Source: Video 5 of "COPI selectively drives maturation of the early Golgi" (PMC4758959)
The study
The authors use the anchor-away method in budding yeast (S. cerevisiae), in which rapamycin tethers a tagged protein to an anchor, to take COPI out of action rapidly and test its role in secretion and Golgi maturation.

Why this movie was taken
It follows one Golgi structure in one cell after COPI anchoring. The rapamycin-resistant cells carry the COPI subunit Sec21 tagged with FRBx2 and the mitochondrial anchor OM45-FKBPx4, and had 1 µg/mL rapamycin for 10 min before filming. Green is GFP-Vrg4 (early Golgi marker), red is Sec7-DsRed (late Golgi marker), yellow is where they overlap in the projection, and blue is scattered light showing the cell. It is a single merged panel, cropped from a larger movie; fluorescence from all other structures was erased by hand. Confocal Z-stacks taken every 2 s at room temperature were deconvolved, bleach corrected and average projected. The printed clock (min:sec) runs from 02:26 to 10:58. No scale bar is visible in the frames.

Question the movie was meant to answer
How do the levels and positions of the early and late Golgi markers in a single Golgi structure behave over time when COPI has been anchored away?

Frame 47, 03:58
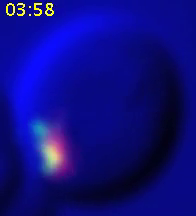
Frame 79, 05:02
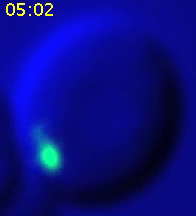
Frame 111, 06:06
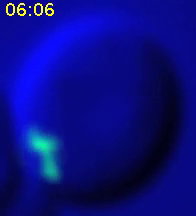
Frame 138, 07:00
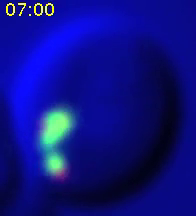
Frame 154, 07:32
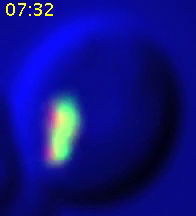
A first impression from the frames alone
Sec7 leaves, stays away for about two minutes, then returns to membrane that never lost Vrg4. Frames: strong Sec7 at 03:24-03:38 dwindles to a wisp at 04:08. It is absent at 04:22-06:20, reappears at 06:34 and is saturating by 07:46-08:12, while Vrg4 is present throughout. Established: a normal cisterna runs one way, losing Vrg4 as Sec7 arrives. Inference: with COPI anchored, the late program may behave as a repeatable on/off module that needs no prior early-marker clearance. The movie's question targets marker dynamics, so the authors may already have noted this. Whether it is periodic is open, because only one off/on cycle is seen.

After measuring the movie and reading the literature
Late Golgi marker leaves and returns without COPI
In a yeast cell whose COPI coat was taken away, one Golgi structure lost the late-Golgi protein Sec7 for just over two minutes and then regained it while still carrying the early-Golgi protein Vrg4, which is what the authors themselves reported.

What cannot be tested comes first: these merged, partly clipped movies cannot show how Sec7 leaves or returns, whether the membrane is the same throughout, or whether the process has a period.

A normal yeast Golgi cisterna is thought to mature once: early residents such as Vrg4 leave as Sec7 and other late proteins arrive. The reader saw one structure in a COPI-anchored cell lose Sec7, remain Vrg4-positive, and regain Sec7.

The pixels confirm this single event. Sec7 falls from a clipped plateau to under a tenth between about 03:40 and 04:06, is at background from 04:18 to about 06:26, starts to return at 06:28-06:34, and is clipped again by about 07:40. High gain finds no hidden Sec7, although it shows faint red when present. Because this movie was hand-edited, its unedited parent matters: Video 3 has the same gap in the same place while nearby structures stay red.

It repeats in 4 of 4 tracked COPI-anchored structures: two followed with Sec7 and two with the transmembrane late protein Kex2. With COPI working, 0 of 2 tracked structures do so; both exchange Vrg4 for Kex2 once. The authors chose all six, so these counts are not frequencies.

Several measurements qualify the reading. Vrg4 drops about 40% while Sec7 is away and then rises about 2.3-fold, unlike the nearly flat published trace for Structure 1. Red lies beside the green before leaving, and a neighbouring Sec7 blob fades as this structure brightens, so membrane exchange may contribute; the authors say that they cannot tell fusion from other transport. After 10:58 the site seems to lose Vrg4 before Sec7. Gap lengths differ between structures. Thus Sec7 can leave and return without Vrg4 being cleared; an autonomous module is not shown.

The paper reports the event directly: red disappeared for ~2 min before returning even stronger. Fig. 9B shows it, Figs 9A and 11C plot the equivalent, and Fig. 12A draws the same explanation. The nearest other paper, PMC5047698, restates it and reports no such cycling when COPI is degraded.

One lead remains: in this one cell, the structure's Sec7 and the rest of the cell's Sec7 move oppositely with a nearly constant sum. It is one swing, other cells' slow trends also correlate with it, and the mother-bud pair compensates weakly, so I do not claim a shared pool. The finding as given is real, and is the source paper's own central result.

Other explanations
1. A late compartment separates and other late or hybrid membrane joins later (about 0.25 as main cause, perhaps 0.4 as contributor). Untested: needs higher resolution. For: at 03:44-03:56 red and green lie side by side, and red wisps lie off the green at 04:06-04:14; green changes with red; at 07:30-07:50 the neighbouring Sec7 blob fades as this structure brightens, with purple wisps between them. Against: first re-entry at 06:28-06:50 is weak and scattered on the green body, with the neighbour still separate. The authors cannot tell fusion from other carriers.
2. A shared, limited Sec7 pool (about 0.15). For, in 1 of 1 such cell: structure and rest-of-cell Sec7 move oppositely (Spearman -0.93; sum CV 0.087 against 0.44 if independent). Against: one swing, clipped pixels; 3 of the other 4 cells correlate with the structure at +0.5 to +0.73 and 1 at -0.84, so unrelated slow trends give large correlations; the mother-bud pair of Structure 1 compensates only weakly.
3. Manual erasing removed the red: rejected by Video 3, <0.02.
4. Bleaching, focus or display: rejected; red recovers, green stays, nearby red stays bright, <0.02.

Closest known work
PMC4758959 (source, opened): same structure, movie and interpretation; differs only in giving no trace for Structure 2.
PMC5047698 (2016, passages opened): restates the finding as repeated loss and gain of late markers; against its generality, with degraded COPI subunits signals were sustained with no repeated loss and gain, and they note that anchored COPI might still interact with the Golgi.
PMC12458367 (2025 preprint, passages opened): partial COPI inactivation lengthens Vrg4 residence from 94 to 140 s without significantly changing Kex2; agrees, milder treatment, no cycling described in the passages read.
Left as new: only the 1-structure Vrg4 dip and the 1-cell opposite Sec7 trend, both unproven.

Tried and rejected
Residual Sec7 in the gap: none above compression texture at gain 6, none in the unedited parent. Erasing, duplicate frames, bleaching, focus: rejected. Strictly constant Vrg4: rejected for this structure. Shared-pool test: strong in 1 cell and the most extreme of 257 circular shifts, but traces are slow and autocorrelated; other cells correlate too (+0.5 to +0.73, -0.84) and mother-bud compensation is weak (sum CV 0.135 against 0.181 if independent), so it is not claimed. Periodicity: one cycle here; the dark gap was about 2 min here but about 0.5 min for the first in Video 4, and Kex2 in the Video 9 left structure is irregular, with brief spikes, which speaks against a fixed period. A first whole-cell run failed for memory and was redone. After tracking ended, a fixed box shows Vrg4 falling from about 170k (10:18) to 66k (12:18) while Sec7 only falls from 411k to 336k, and Sec7 gone by 14:18. That speaks against indefinite Vrg4 retention, but movement out of the box and loss of identity prevent a firm claim.

